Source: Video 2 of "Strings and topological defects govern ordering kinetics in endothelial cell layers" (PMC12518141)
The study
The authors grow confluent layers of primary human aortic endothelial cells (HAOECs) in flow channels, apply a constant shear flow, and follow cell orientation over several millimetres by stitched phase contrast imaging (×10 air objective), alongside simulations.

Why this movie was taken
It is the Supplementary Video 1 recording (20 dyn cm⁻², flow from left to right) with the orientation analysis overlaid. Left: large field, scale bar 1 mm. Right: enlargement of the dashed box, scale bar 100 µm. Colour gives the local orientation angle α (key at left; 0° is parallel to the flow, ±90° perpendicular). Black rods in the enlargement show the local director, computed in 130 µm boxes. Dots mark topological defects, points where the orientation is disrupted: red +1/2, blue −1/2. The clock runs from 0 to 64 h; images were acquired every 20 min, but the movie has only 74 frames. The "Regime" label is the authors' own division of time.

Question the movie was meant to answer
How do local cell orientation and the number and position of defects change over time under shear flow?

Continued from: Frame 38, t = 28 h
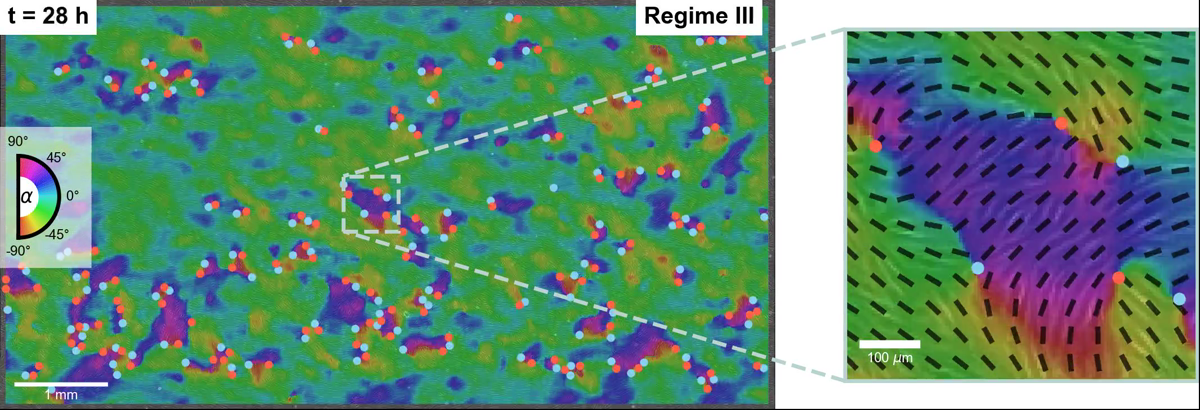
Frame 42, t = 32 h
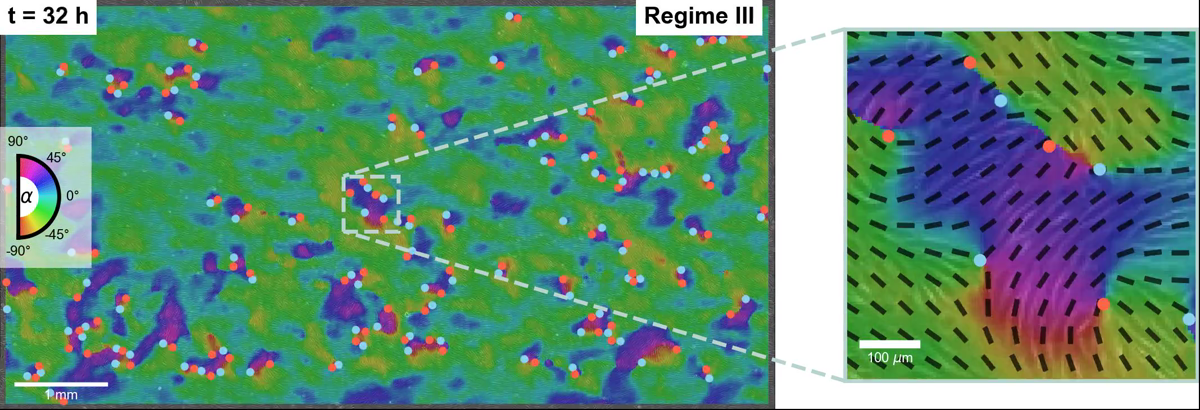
The negative majority is squeezing the steep holdout from its sides. In the enlargement, cells on its upstream-facing flank turn from positive tilts to near the flow axis, and cells beside its downstream side ease toward 0°, leaving a narrower waist by 32 h. Its ends respond differently: cells in the upstream arm now share about 30-45°, while those near the base steepen to roughly 60-80°. The base ±1/2 pair persists.

At the tip, negatively tilted cells swing almost perpendicular at 29-30 h, briefly opening another pair on their downstream side, then return to about -45° by 32 h. Conflict there is still strong enough to flip cells. A ±1/2 pair that opens along the upper flank at 29 h lasts, so that border has not been resolved.

Across the layer, defects fall by about a fifth, to roughly 95 of each sign, and nearly all of the loss is in the crowded lower half; the upper half keeps its clusters. Average alignment with the flow starts to recover. Neighbour alignment and flow guidance are probably removing small, weakly supported patches first, leaving larger steep groups as the main remaining disorder.

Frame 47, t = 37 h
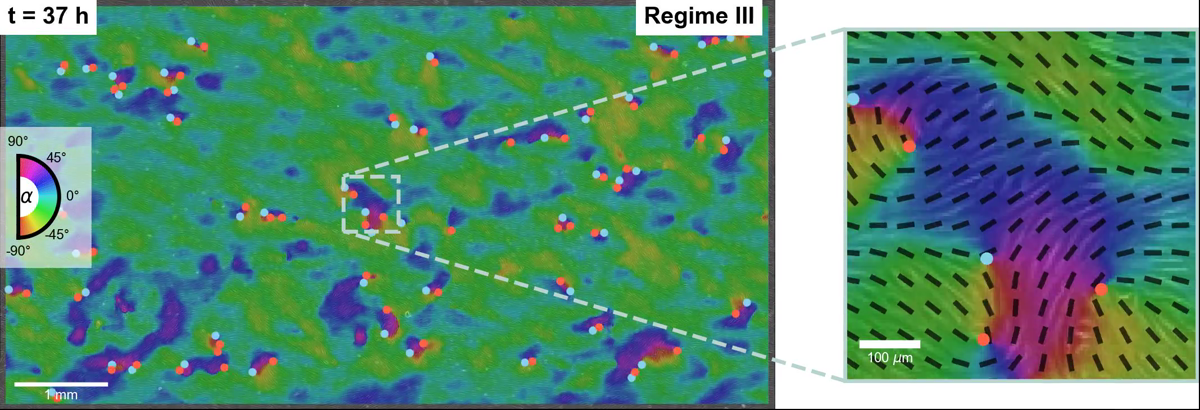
The sheet is now shedding defects faster, because steep groups are easing enough to meet the negative majority through the flow axis. In the enlargement, the holdout's upper border settles this way: the tip pair flickers at 33-34 h, both border pairs are gone by 35 h, and by 37 h a band of flow-parallel cells joins the two tilts. The adjoining holdout cells ease to roughly 25-40°, so the border that looked unresolved at 32 h gave way within three hours.

Conflict retreats to the holdout's ends. Cells at its upstream end turn through the perpendicular to steep negative tilts beside a persistent +1/2 defect. The base steepens, and its upstream seam gains a +1/2 below the old −1/2.

Across the layer, defects drop sharply, from roughly 95 to 55 of each sign. In the lower upstream part, steep groups keep their positive tilt but turn shallower and lose about half of their defects. Sustained shear is probably adding cytoskeletal guidance to neighbour coupling, though this movie cannot separate them.

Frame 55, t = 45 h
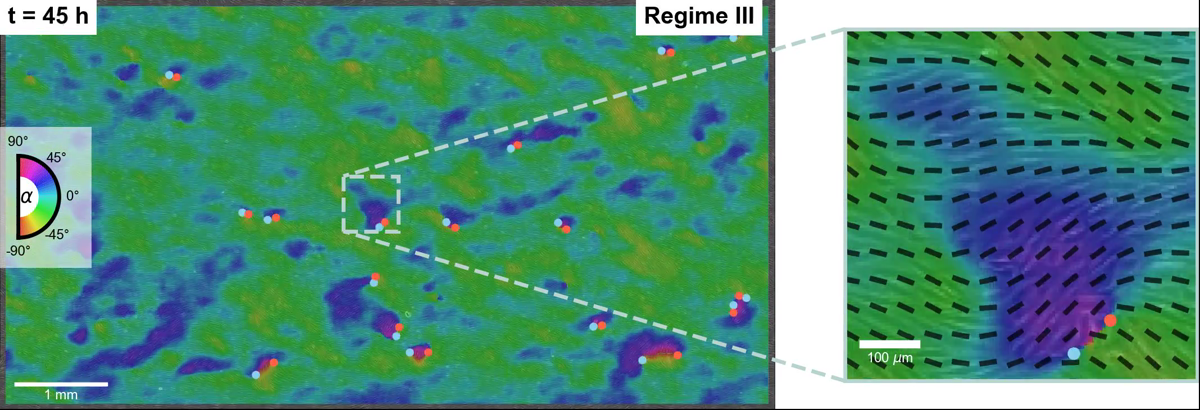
The sheet is shedding its long-lived conflicts as both tilts ease toward the flow axis. In the enlargement, the holdout's base reverses the steepening I noted at 37 h, turning gradually from about 60-80° to 40-55°, while the negative cells beside it relax to roughly -20 to -30°. Once the two tilts differ by less than 90°, the path through the axis becomes the shorter one. That probably explains why the turn is gradual but the defects go abruptly: the upstream-end pair draws together and vanishes by 42 h, and the base seam that persisted for most of the movie closes between 42 and 44 h. A close ±1/2 pair reopens on the downstream flank at 45 h, where the mismatch is still near that threshold.

Across the layer, defects fall to perhaps a third. Lower upstream groups lose theirs yet stay positive, so defect loss precedes full alignment. Steep groups near the lower downstream edge keep theirs. Sustained shear guidance is probably easing both tilts, alongside neighbour coupling.

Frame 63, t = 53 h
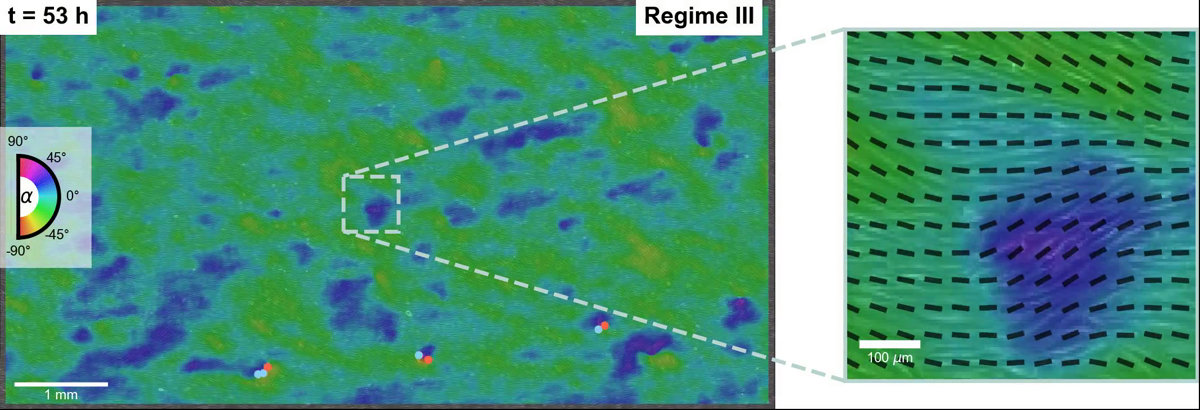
The endothelial sheet has reconciled nearly all its conflicting tilts without yet sharing one direction. Across the layer, about sixteen close pairs fall to three sites in the lower half. The steep groups near the lower downstream edge, which resisted at 45 h, ease and lose their defects between 50 and 52 h. Many positive groups survive as shallower patches, because nematic order needs only smooth turning between neighbours, not uniform direction.

In the enlargement, the downstream-flank pair closes by 46 h, and cells in the upstream arm join the flow axis by 48 h. A few cells on the upstream flank then steepen, opening a pair that is gone by 50 h. Such local motility can still make defects, but their surroundings now lie near enough to the axis to reabsorb them quickly. The remaining core eases to about 25-40°, ringed by nearly flow-parallel cells. Shear-guided stress fibres and neighbour coupling probably both restore these cells toward the axis.

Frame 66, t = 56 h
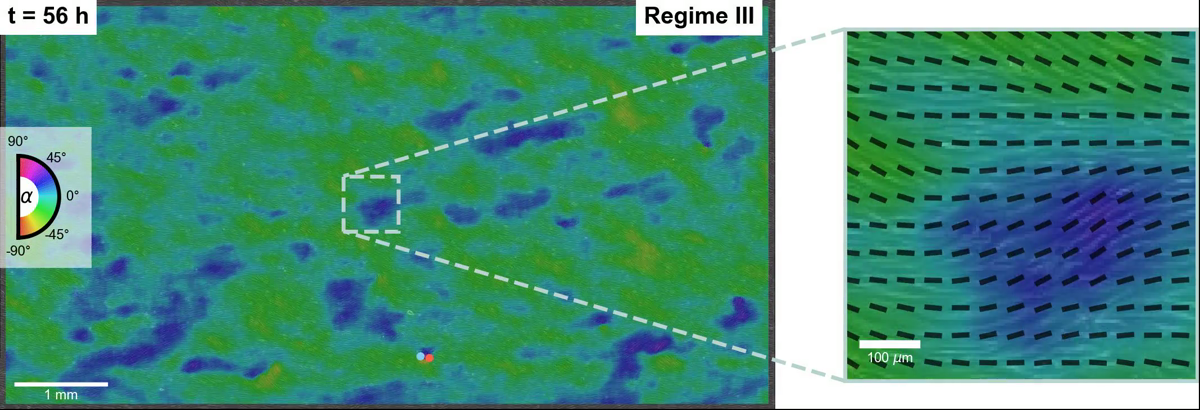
The endothelial sheet is close to free of defects, but its remaining tilted groups are smoothing out rather than disappearing. Of the three defect sites left at 53 h, the downstream one clears by 54 h and the upstream one by 55 h, first losing an extra −1/2. Only the middle pair persists, its members no more than about 100 µm apart, where steep cells of opposite tilt still meet.

In the enlargement, the group's steep upstream core eases to about 20-25°, while cells on its upstream flank turn from almost flow-parallel to about 10-20° positive. The steepest cells now lie on its downstream side, at roughly 30-35°. Neighbour coupling is probably spreading the tilt over more cells, making it shallower, though cell migration could also shift the core.

Across the layer, most shallow positive patches barely change. Gentle bends cost little, so neighbour alignment probably flattens them only slowly, and shear guidance has not yet erased them.

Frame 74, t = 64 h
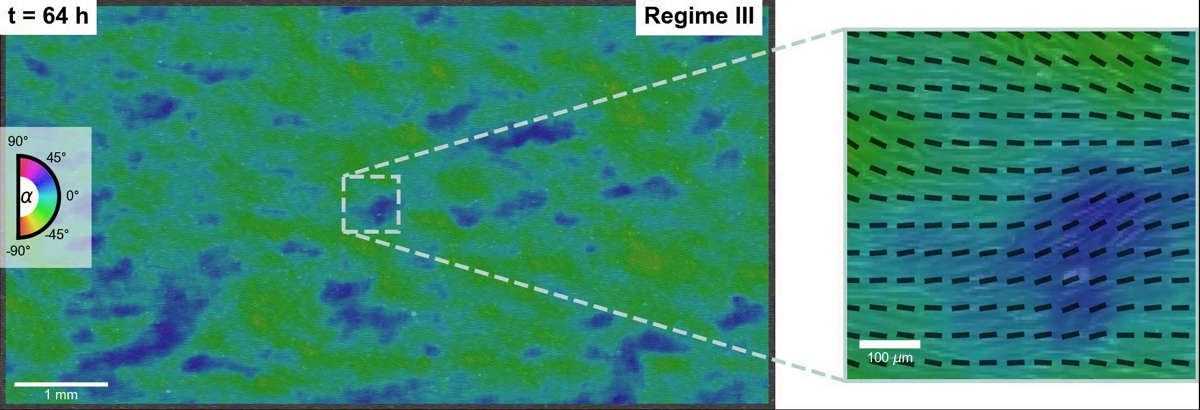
The endothelial sheet clears its last detected defects and ends continuously aligned along the flow, though still gently wavy. The final ±1/2 pair is absent at 59-60 h, reopens at 61 h and is gone again from 62 h to the end, so a few steep cells there still flip across the threshold before their neighbours reabsorb them.

In the enlargement, cells on the group's upstream side turn from about 20-25° to nearly flow-parallel, leaving a narrower core at roughly 25-30° downstream. The spreading of tilt I described at 56 h has therefore given way to erosion from the edge. The negative patch upstream also narrows, yet its remaining cells keep their tilt.

Across the layer, several positive patches shrink or fade, especially toward the downstream edge, while lower upstream ones persist. A negative bias of about 7° remains on average, roughly half of its largest value. Average alignment with the flow is the highest of the movie and still creeping up, so the sheet has not reached a plateau. Neighbour coupling probably removed the sharp mismatches, while sustained shear guidance, through stress fibres and adhesions, slowly draws in the shallow tilts. This movie has no unsheared control to separate the two.

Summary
Human aortic endothelial cells sense shear through junctional and other sensors (PMC11294477) and, in other work, remodel stress fibres and adhesions over hours. Elongated neighbours also align with one another, so the monolayer behaves like a nematic that responds to flow. The sheet reached flow alignment in three stages, not steadily. At 0 h order was only local, with about 345 defects of each sign between patches tilted to either side of the flow axis. By 10 h four-fifths of these were gone, largely by apparent loss of opposite-sign pairs as mismatches resolved through that axis. Then alignment got worse: most cells leaned increasingly to the negative side, while steep positive groups held out and recruited neighbours. Directions at their borders passed through the perpendicular, and defects nearly doubled to about 135 of each sign at 22-25 h; alignment with the flow was lowest at 26-29 h. Finally both tilts eased: defects fell to about 55 of each sign by 37 h, three sites by 53 h and none from 62 h. Shallow wavy tilts remained. Shear guidance and neighbour coupling probably acted together.

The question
The movie answers this clearly for the course of events, but not for mechanism. Orientation goes from a patchwork of opposing tilts (0 h), through early alignment (best at about 7 h) and a negative majority with steep positive holdouts (17-32 h), to near-flow alignment with gentle undulations (64 h). Defects fall quickly to a minimum at 10 h, rise until 22-25 h, then decline to none; these stages match the authors' three regimes closely. They start throughout the layer and later concentrate around steep groups, especially in the lower half. Counts read from the overlay are good to several per cent, the 130 µm averaging hides finer disorder, and one recording without an unsheared control cannot show that flow caused the changes.

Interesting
First, the majority tilted to one side. The lean built up from the first hours, covered more than half of the layer by about 9 h, averaged about -15° at 28 h and was still about -7° at 64 h. This could reflect cytoskeletal handedness: endothelial cells on ring-shaped micropatterns show a clockwise bias (PMC6527183). Channel or seeding bias is equally possible. The tilt is clear; its cause is uncertain. Reversing flow, rotating the channel and mildly perturbing actin or formins would test it.

Second, order was lost under constant flow between about 10 and 28 h, as holdouts such as the enlarged one recruited neighbours. The authors' velocity maps of the same culture suggest that net downstream drift of the cells peaks near 9-12 h, almost stops around 24-33 h and then recovers, so misalignment coincides with a stall in collective migration. Either may cause the other, or both may follow from changing contractility or crowding. I am confident of the setback, not of its cause. Tracking cells, imaging actin and traction, and mosaic VE-cadherin or PECAM-1 knockdown could separate these explanations.

Third, defects disappeared before tilts did: shallow positive patches survived at 64 h. Eliminating mismatches and aligning to flow may therefore be separate processes. I am fairly confident of the order, but not of separate mechanisms. Removing or lowering shear after 37 h, and longer recordings, would show which step needs sustained flow.

